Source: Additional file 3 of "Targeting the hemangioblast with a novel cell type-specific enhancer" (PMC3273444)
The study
The authors electroporate early chick embryos with eGFP reporters driven by different pieces of the regulatory DNA upstream of the chick Cerberus gene, and examine which cells each piece is active in and what those cells become.

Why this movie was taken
To follow reporter-expressing cells live in a whole embryo. A chick embryo grown in culture was co-electroporated with two constructs: eGFP under one Cerberus regulatory fragment (PCR2; green, cells where the fragment is active or has been recently) and pCAGGS-RFP (red, ubiquitous promoter, a control showing which cells took up DNA). Single panel: green and red fluorescence over a grey transmitted-light-like image. Anterior is to the top. Leica DMIRE2 inverted microscope, 2.5x objective; 6 min per frame, 24 h 12 min in total, stages HH4 to HH11. The clock at upper left is in decimal hours (0.00 to 24.20 h). The file may contain some repeated frames. No scale bar is given.

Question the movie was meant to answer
Where are the green cells over time, how do they move, and how are they arranged relative to each other and to the embryo?

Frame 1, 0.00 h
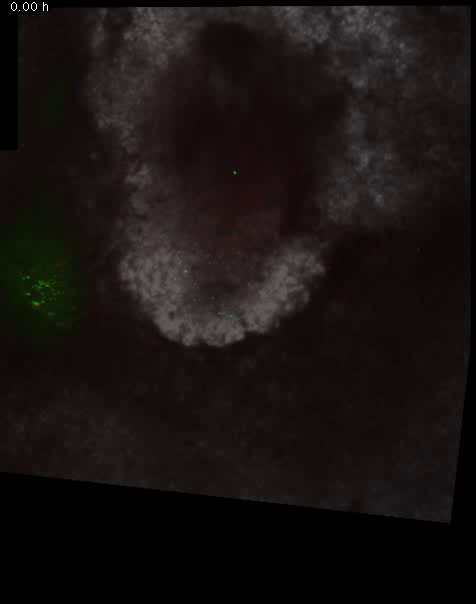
This chick embryo, in culture at about HH4, is a flat disc in mid-gastrulation. The translucent, pear-shaped area pellucida will build the body, and the yolky area opaca around it, granular and light-scattering here, supports nutrition. Epiblast cells normally ingress through the primitive streak and its anterior tip, Hensen's node, to become endoderm and mesoderm, while the hypoblast is pushed forward. Cerberus is a secreted antagonist of Nodal, BMP and, in some species, Wnt. In other chick work its transcripts mark the hypoblast, then the anterior mesendoderm, and later left-sided mesoderm. The PCR2-eGFP reporter asks which of these cells this fragment drives and where they go. Because eGFP is stable, it also marks cells whose enhancer has recently switched off. Ubiquitous RFP shows which cells took up DNA, so a dark cell is informative only where RFP is present.

At the start, the embryo proper has almost no resolvable PCR2-active cells: one isolated point lies in the central area pellucida, perhaps a cell or debris, with faint specks near its posterior rim. RFP is only a diffuse haze there, probably because both proteins are still accumulating. The one strong cluster, carrying both reporters, sits outside the area pellucida, probably in stray electroporated extraembryonic cells. The streak and node cannot be resolved.

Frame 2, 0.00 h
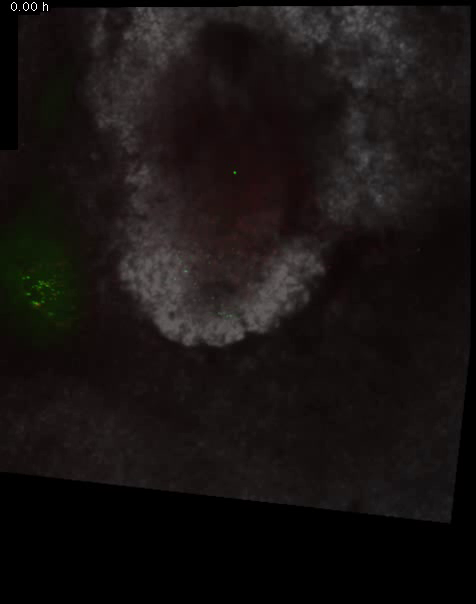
The embryo has not advanced: the clock still reads 0.00 h, so this is the same moment of mid-gastrulation shown again. The lone PCR2-eGFP point in the central area pellucida, the specks near the posterior rim and the extraembryonic cluster carrying both reporters all keep their places. No enhancer switching or cell movement can be inferred, and the point's stillness does not help decide whether it is a cell or debris. The slight differences in the faint RFP haze and posterior specks are no larger than compression flicker, so they do not show reporter accumulating.

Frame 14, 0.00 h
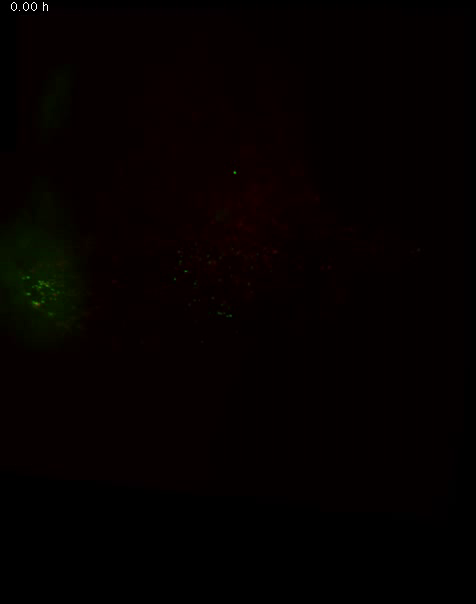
The embryo is still at the same moment, about HH4, but with the grey layer absent here its reporter-expressing cells are easier to see. RFP is not just a haze, as I first wrote: it resolves into many faint points through the central and posterior area pellucida, with a few out beyond its margin. DNA has therefore entered a broad field of cells and the ubiquitous promoter has begun to work.

PCR2-eGFP is more restricted, in a few dozen weak points mostly along the posterior rim and one posterolateral side, where the brighter ones match the specks seen earlier. Many of the RFP points have no visible eGFP, which fits a fragment active in only some cells, though eGFP below detection could look the same. Some rim points show little RFP and may be autofluorescent yolk granules. RFP is faintest anteriorly, so the lack of eGFP there says little yet. No movement or new activation can be inferred.

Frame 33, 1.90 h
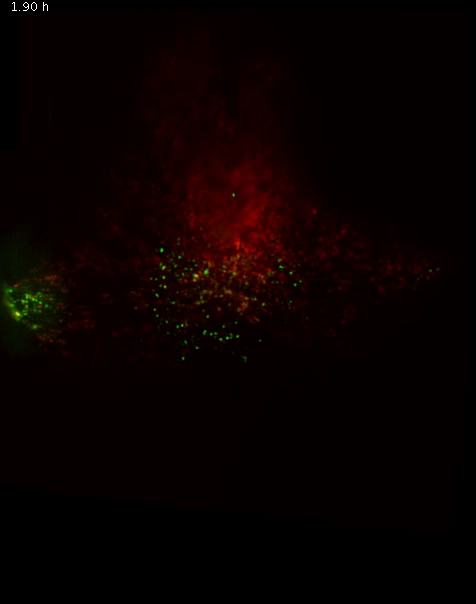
The embryo's electroporated cells are now making both reporters, and PCR2 activity proves regional. RFP has risen steeply in a dense central patch, probably around the anterior streak and node, yet nearly all of this patch lacks eGFP. That absence now means something: those cells took up DNA but PCR2 is inactive, or too weak to detect. PCR2-eGFP instead fills the posterior area pellucida, from a few dozen points to well over a hundred. Double-positive cells lie centrally; flanking and posterior ones show little RFP.

The rim points brightened, which makes my yolk-granule suggestion less likely. The lone anterior point did not, which favours debris.

Most marked cells shift posteriorly together, probably as embryo drift. Against that shift, eGFP cells at the lateral edges move outward and slightly anteriorly, as in ingressed endoderm or mesoderm leaving the streak, although tissue spreading contributes because extraembryonic cells on both sides also move outward. The tissue layer cannot be resolved.

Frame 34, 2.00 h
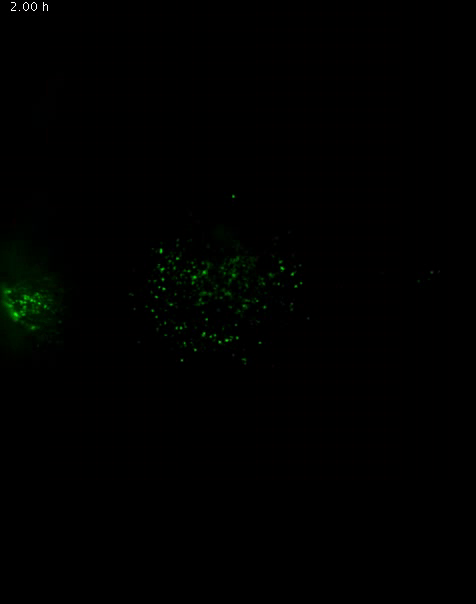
The embryo changes little over these six minutes, but PCR2 activity can now be read without the RFP overlay. RFP is absent from the whole field at once; so stable a protein cannot disappear that fast, so this is a display change and not loss of expression.

PCR2-active cells form one broad, scattered population across the central and posterior area pellucida, with a fairly abrupt anterior limit. Almost none of the densely RFP-marked tissue anterior to it contains eGFP beyond a faint haze, which strengthens the view that PCR2 is inactive or very weak there.

The central cells, partly masked by RFP before, are more crowded, dimmer and blurrier than the sharp, separate flanking and posterior cells. They may have activated PCR2 more recently, or lie in a different tissue layer. Landmark cells keep their relative positions, with only a slight shared posterior shift, probably drift, so this interval adds no evidence for outward migration.

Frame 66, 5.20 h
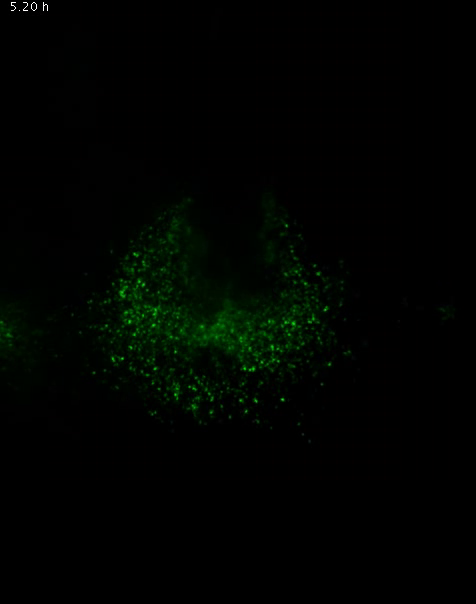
PCR2-active cells now spread from a scattered disc into a U-shaped field, probably mesoderm leaving the streak. In other chick embryos the Cerberus-derived Hb reporter, the family PCR2 belongs to, labels VEGFR2-positive blood and vessel precursors (hemangioblasts) in the posterior extraembryonic region at HH5 (PMC5850097). Resolved eGFP cells roughly triple, so new cells are switching PCR2 on or reaching detectable eGFP; division alone seems too slow.

From about 2.5 to 4.7 h, two wings lengthen forward on either side of the midline, mainly because dim new cells appear ahead of those already bright. Matched cells near the tips move outward and hold their place or slip slightly posteriorly, while central and posterior cells move posteriorly several times farther. The wings therefore lag behind a general posterior shift rather than clearly migrating forward, and tissue expansion could explain much of the outward movement.

The anterior midline between the wings stays almost eGFP-free, so the earlier abrupt anterior limit now holds only there. The central patch brightens but stays blurred, favouring a dense or different layer, probably streak cells, over recent activation alone. It shifts posteriorly more than the landmarks, perhaps as the streak begins regressing. A sparse pocket persists behind it. Dimming after 4.7 h affects the whole field, so it is probably focus. The lone anterior point has vanished, further favouring debris.

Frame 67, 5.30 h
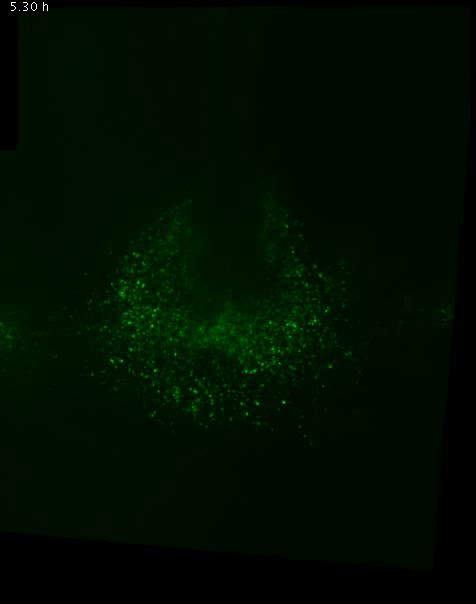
The PCR2-active population hardly changes in these six minutes: the U-shaped field keeps its two forward wings, its blurred central patch, probably streak, and the sparse pocket behind it, and nearly every bright cell can be matched one to one. A uniform haze now covers the whole field and ends at straight edges unrelated to anatomy, so it is raised background and not PCR2 switching on. The anterior midline between the wings therefore still contains no resolved eGFP cells.

Posterior cells and the extraembryonic clusters on both sides slip slightly posteriorly, while the wing tips stay almost in place. That fits cells at the tips still advancing relative to the surrounding tissue, but the shifts are close to registration error, so they add only weak support for active migration.

Because background can jump this quickly, the field-wide dimming I attributed to focus after 4.7 h could equally reflect illumination or display scaling.

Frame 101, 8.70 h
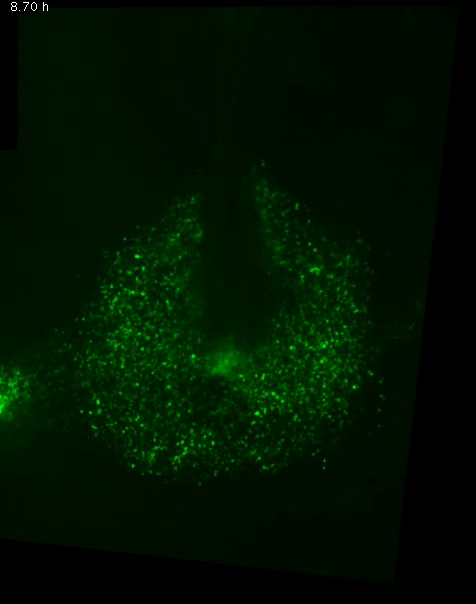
PCR2-active cells are being drawn out along the head-to-tail axis, probably as the node and streak regress and the body axis extends. The blurred central patch gradually condenses into a compact spot and moves posteriorly, while the wing tips hold or advance, the one to its right farthest. Patch-to-tip distance grows by about 30-50%, and the whole field lengthens more than it widens.

The midline corridor between the wings lengthens and narrows yet still contains almost no resolved eGFP cells. Known axial tissue left by the regressing node, notochord and overlying neural plate, would fit, as would wing cells converging medially; without RFP, poor DNA uptake remains possible.

The wings fill with more cells, and the pocket behind the patch gains dim ones, consistent with continued PCR2 activation, ingression and some division, though generally brighter signal also aids detection.

Matched cells near the tips now move forward themselves, most clearly in the wing to the patch's right after about 7 h. Extraembryonic clusters shift unequally and the image is slightly rotated, so active migration still cannot be separated from tissue stretching.

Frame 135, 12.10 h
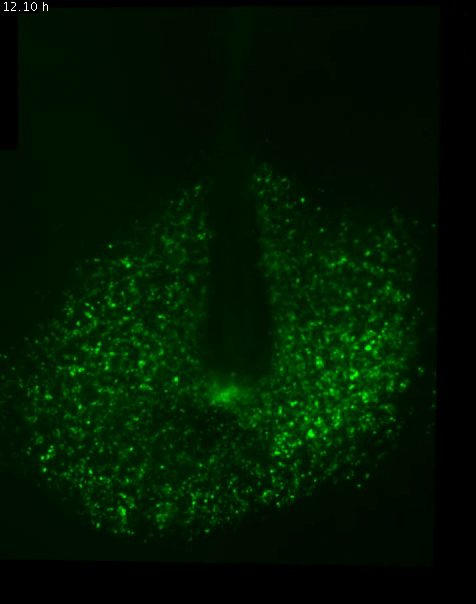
PCR2-active cells now spread sideways and posteriorly, probably as migrating mesoderm carried by, or moving with, the expanding embryo. The field widens by about a third and lengthens by about a quarter, so lengthwise stretching no longer dominates. Its sides and posterior margin advance steadily while the anterior wing tips barely move.

The compact central patch, probably streak or node-region tissue, still moves posteriorly. The posterior margin retreats faster, however, so regression alone does not explain the movement; expansion contributes too.

The medial edges of both wings straighten beside the still nearly eGFP-free midline. Converging cells and extending axial tissue would explain that sharp border, although notochord and neural plate are not visible here.

Wing cells look coarser, with some apparent short chains. They may be aggregating, as blood and vessel precursors do in other chick embryos, but blur could mimic this, and no network is evident. The wing to the patch's right also becomes the brighter, about 1.4-fold, having been slightly dimmer at 8.70 h. Its cells thin out just inside the limit of the recorded field, so cropping does not create this difference, but stronger expression, crowding and unequal DNA uptake cannot be separated.

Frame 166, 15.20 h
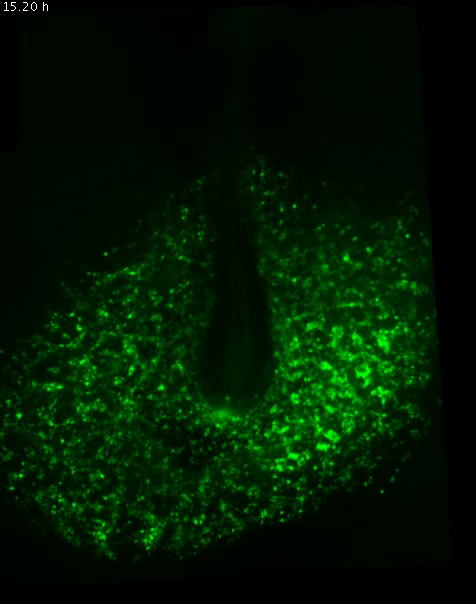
PCR2-active cells are now gathering into clumps and short cords, probably as mesoderm begins forming blood islands and vessel precursors. Scattered points give way to coarser groups around eGFP-poor gaps, most clearly in the lateral and posterior wing to the patch's right. Individual clumps can be followed from about 13 h as they enlarge almost in place, and one partial ring persists around its gap. That makes blur an unlikely explanation, strengthening my earlier suggestion of aggregation. In other chick embryos hemangioblasts aggregate into blood islands at HH7-8 (PMC7717972), and in a companion movie at HH10-11 cells carrying this same reporter fill blood islands and the strands between them. No lumen, flow or lineage marker is visible here. Brightening also reflects eGFP accumulation and cell crowding, so it need not mean stronger PCR2 activity.

The central patch moves posteriorly, flattening and dimming relative to the wings, perhaps as cells leave it or dilute their eGFP. The midline corridor lengthens and narrows anteriorly but stays broad posteriorly, as expected of an extending axis with neural plate still wide near the regressing node. The brighter wing's straight outer edge, with no marked cell beyond it, is probably the limit of the recorded field; the wing's extra brightness, now nearly twofold, lies well inside it.

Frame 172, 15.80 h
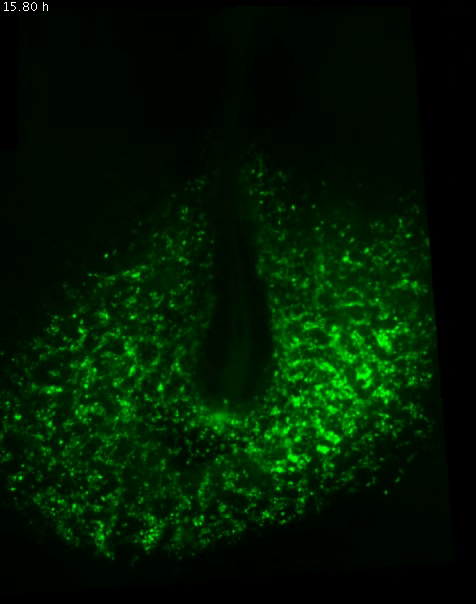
PCR2-active cells keep joining into cords and rings, mainly by linking up where they lie rather than travelling. Over these 36 minutes the largest lateral clumps hold their places and shapes. Closer to the midline, in the wing to the patch's right, points and short pieces line up into clearer curved strands around eGFP-poor gaps, and similar but sparser strands appear in the opposite wing. This extends the aggregation seen earlier into more medial tissue, as a spreading vessel plexus would. The vessel-like strands that this reporter marks in the companion movie make an endothelial identity plausible, but no endothelial marker is shown, and slightly sharper focus may help reveal the strands.

Cells in the pocket behind the central patch stay separate and rounded. They may be more recently ingressed, or lie in another layer such as endoderm, so not all PCR2-active cells are assembling.

The patch dims and creeps posteriorly only slightly, consistent with slow continuing regression. The midline corridor hardly changes and still lacks resolved eGFP cells; its faint lengthwise lines could be axial tissue autofluorescence or weak eGFP.

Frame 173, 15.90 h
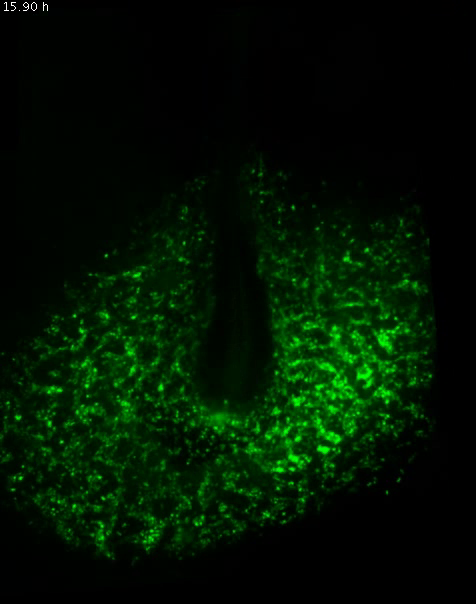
The PCR2-active population does not measurably rearrange in these six minutes. The large lateral clumps, the curved strands around eGFP-poor gaps and the separate cells behind the central patch can all be matched almost one to one. Assembly into cords therefore proceeds over tens of minutes to hours, as expected if cells adhere and link up slowly where they lie. The patch also holds its place, so any streak regression over this interval is too small to detect.

The faint haze across the field falls abruptly while the bright cells stay nearly unchanged, so this is a background change and not loss of eGFP. The lengthwise midline lines fade with it, which favours autofluorescence or scattered light in axial tissue over weak PCR2 activity, and the corridor still has no resolved eGFP cells.

In the previous frame the haze stopped at the same straight edge as the brighter wing, which further supports a recorded-field limit there, so PCR2-active cells may continue beyond it.

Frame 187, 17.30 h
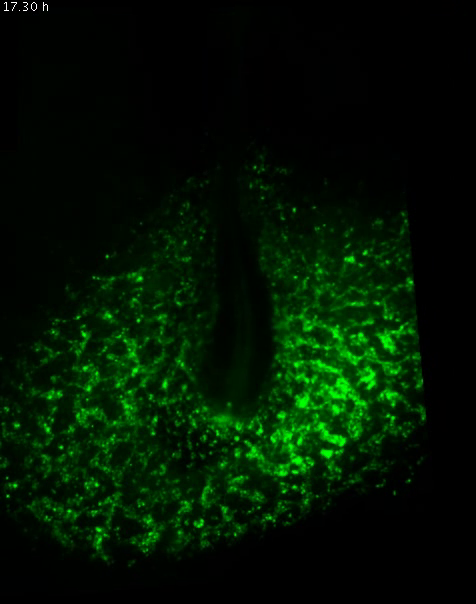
The PCR2-active cells are knitting their clumps and short cords into a more continuous meshwork, so assembly now extends through both wings. The large clumps beside the midline corridor and farther out barely move, while strands between them thicken and join gradually over this 1.4 h. In the opposite, sparser wing, scattered points also resolve into branching cords around clearer eGFP-poor gaps. In quail embryos vessel precursors assemble such a network while moving both with the tissue and on their own (PMC2939056), so a vascular plexus is probable here, but no lumen, flow or endothelial marker is shown.

Behind the central patch, many cells remain rounded and separate, so the two behaviours persist side by side. The patch dims but hardly moves, suggesting that regression is slow here or offset by image alignment. The midline corridor still lacks resolved eGFP cells.

The wing's straight outer edge shifts inward and tilts as a line, cutting across strands. This supports a recorded-field limit, so cells missing there have not necessarily lost eGFP.

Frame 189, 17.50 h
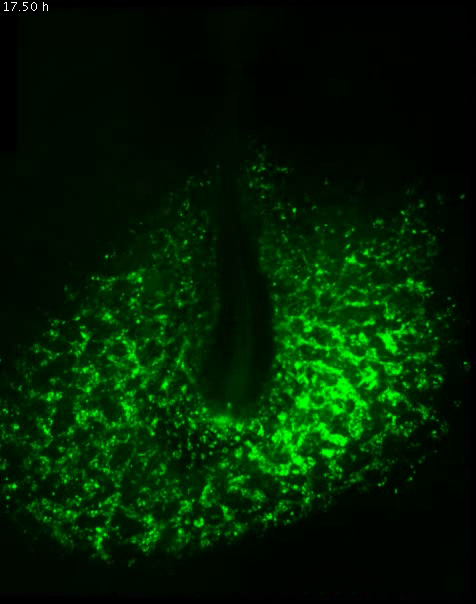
The PCR2-active meshwork barely rearranges in these 12 minutes, but the full lateral extent of the wing to the patch's right is now visible. Cells beyond the former straight edge appear together within one six-minute step, already as formed cords and points, while their inner neighbours stay in place. Neither migration nor enhancer activation would produce that so abruptly, so the edge was indeed a recorded-field limit.

The wing's true margin is ragged: dense medial clumps and cords give way to shorter strands, then isolated cells. Fewer marked cells may reach this far, or those at the margin may be less assembled; a single view cannot separate these. With the wing complete, it still looks brighter than its opposite, so the missing strip does not explain the asymmetry, although unequal DNA uptake could.

The separate cells behind the patch and the eGFP-poor midline corridor persist, so any regression or further linking is too slow to detect here.

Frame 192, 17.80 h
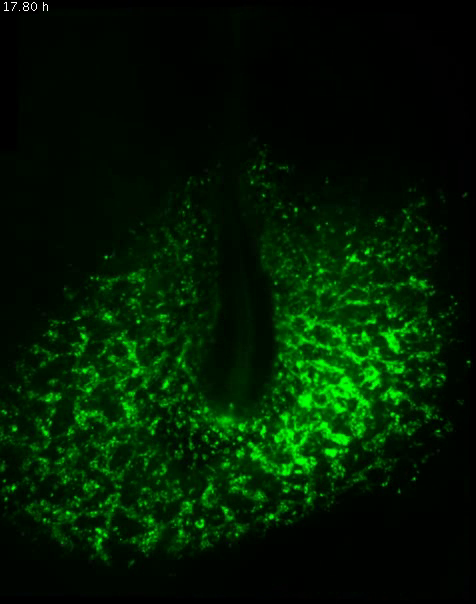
The PCR2-active meshwork keeps its wiring over these 18 minutes while the tissue carrying it seems to widen very slightly. Clumps, strands and the partial rings around eGFP-poor gaps match almost one to one, and no new link is clear. Yet relative to the opposite wing, which stays almost still, cells in the wing to the patch's right creep outward in small steps, farther the more lateral they lie. A rigid sideways drift would move all cells equally, so this graded shift fits a connected sheet being stretched by embryo expansion, not cells migrating singly. It amounts to only about 1% of the field's width, slower than the earlier outward spread, and a small alignment error could contribute.

Wing brightness rises and falls back within minutes, so it does not report a change in PCR2 activity. The rounded cells behind the patch remain separate, and the patch keeps its place along the axis, so neither further assembly nor regression is detectable.

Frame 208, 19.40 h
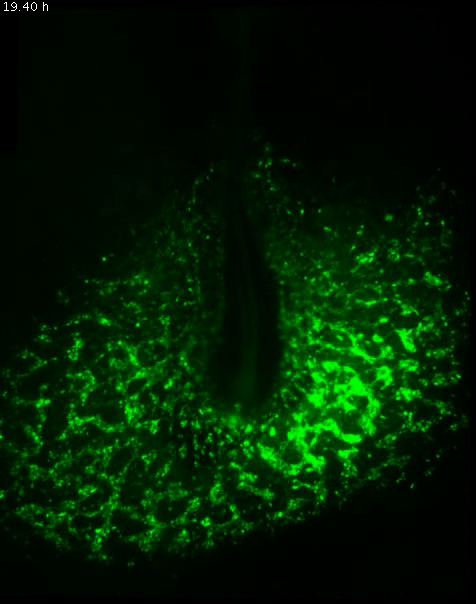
The PCR2-active meshwork is being stretched sideways and remodelled into thicker cords around larger, clearer eGFP-poor gaps. Over 1.6 h both wings move outward gradually, with lateral clumps moving farther than those beside the midline corridor, and the network widens by roughly 5% with no clear lengthening. Because neighbouring clumps mostly keep their order, expansion of the embryo probably carries a connected sheet. The opposite wing, almost still at 17.80 h, now clearly spreads too.

In the brighter wing, clumps merge into smoother, broader aggregates, and partial rings open around their gaps. Blood-island and capillary-plexus precursors in other chick embryos reorganise like this, but tissue tension alone could also open gaps, and eGFP accumulation may make cords look thicker.

The rounded cells behind the dimming central patch still have not joined the mesh. The corridor stays free of resolved PCR2-active cells, and marked cells along its anterior edges now form looser lengthwise rows, perhaps following the extending axis.

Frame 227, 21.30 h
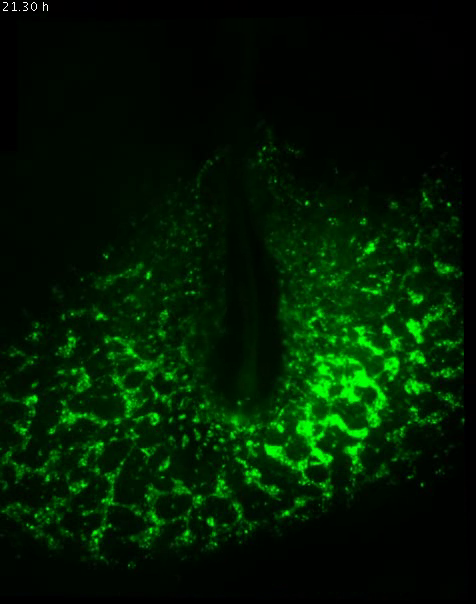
The PCR2-active meshwork is compacting into smoother, more sharply bounded cords around rounder, emptier gaps. In the brighter wing, partial rings gradually round up and clear, while in the opposite wing loose granular strands thin into branched cords and a pair of near-complete rings forms posteriorly. Lateral clumps move outward by about 4% of their distance from the midline, but the largest gaps in the brighter wing and those of the posterior network enlarge by roughly a fifth. Stretching alone is therefore unlikely; cells probably also condense into the cords, as vessel and blood-island precursors do in other chick embryos. No lumen or flow is shown.

Beside the midline corridor, a band of fine, dispersed eGFP cells stays outside the coarse mesh, and the rounded cells behind the patch also remain mostly separate. Assembly thus depends on position, perhaps because these cells belong to other mesoderm or endoderm; the related Hb enhancer is also active in lateral plate mesoderm inside the embryo (PMC7717972). At the corridor's anterior end, one row sharpens into a curved line, perhaps along a tissue border. Patch and posterior margin barely move while anterior cells move forward, so the field lengthens by about 3%; axis elongation fits, but regression itself remains undetectable.

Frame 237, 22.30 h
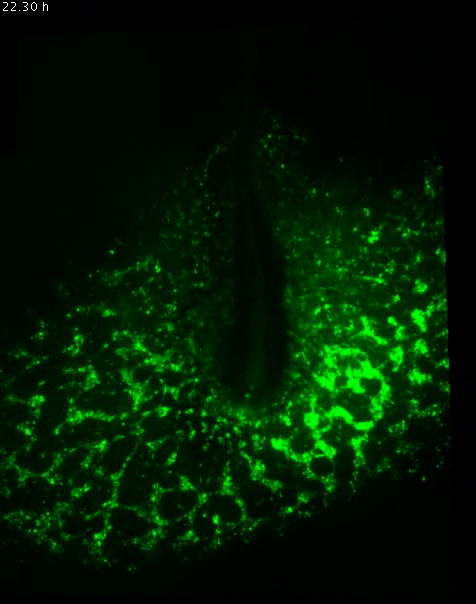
The PCR2-active meshwork refines its existing wiring while the tissue carrying it stretches along the head-to-tail axis. Over this hour nearly every cord and ring can be matched, and marked clumps on the two sides keep almost the same separation, so the earlier sideways stretching has become too slow to detect. Cells at the corridor's anterior end, however, move forward while the posterior margin stays in place, and the field lengthens by about 3%. Part of the movement is a shared shift, probably drift or image alignment, but a shift alone cannot lengthen the field; continuing axis elongation would.

In the brighter wing, gaps gradually round up and their bounding cords sharpen, and one lateral clump draws out into a branched shape. Cells probably continue to adhere and condense around the spaces, as in a maturing vascular plexus, but no lumen or flow is shown.

Closer to the midline, some finely dispersed cells faintly align into thin arcs. This hints that the band I described as outside the mesh is beginning to organise, although better focus could also reveal them. The corridor stays free of resolved eGFP cells, and many cells behind the patch remain separate. Cells missing at the brighter wing's outer edge are cut off by the returning field limit, not lost.

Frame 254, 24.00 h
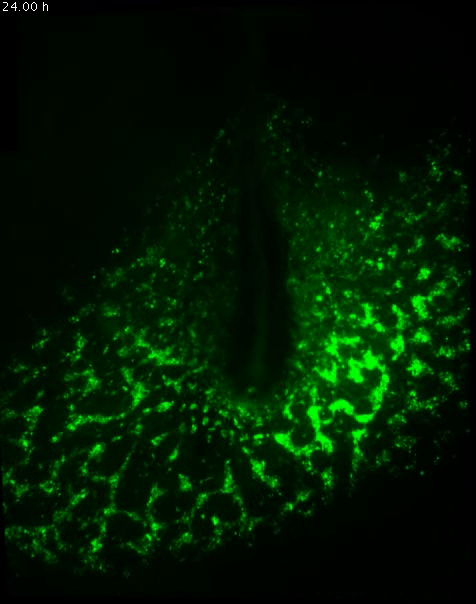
The PCR2-active meshwork is coarsening: some links between clumps thin and part, so small eGFP-poor gaps merge into larger ones. In the brighter wing, the thick mass beside the midline corridor gradually separates into an arch and two lower pieces, mainly after about 23 h, while its long outer cord persists. In quail embryos the gaps of the plexus likewise disappear and re-form at HH9-12 (PMC2939056), but tension pulling weak joints apart is also possible, and general dimming may hide faint links. No lumen or flow is shown.

Marked cells at the corridor's anterior end move forward while posterior rings slip slightly back, lengthening the field by roughly 5% with little widening. This fits continuing axis elongation. The brighter wing moves forward and the opposite wing backward, while the corridor tilts the way rigid rotation of the embryo would not tilt it, so the two sides are being sheared past each other, perhaps because the sheet is stretching obliquely.

The thin arcs seen medially have not developed, weakening my suggestion that this band was organising. Cells behind the patch remain mostly separate, some in short rows radiating from the axis's caudal end, as if tissue there is stretched. The corridor stays free of resolved eGFP cells. Outer cells returned only because the field limit moved.

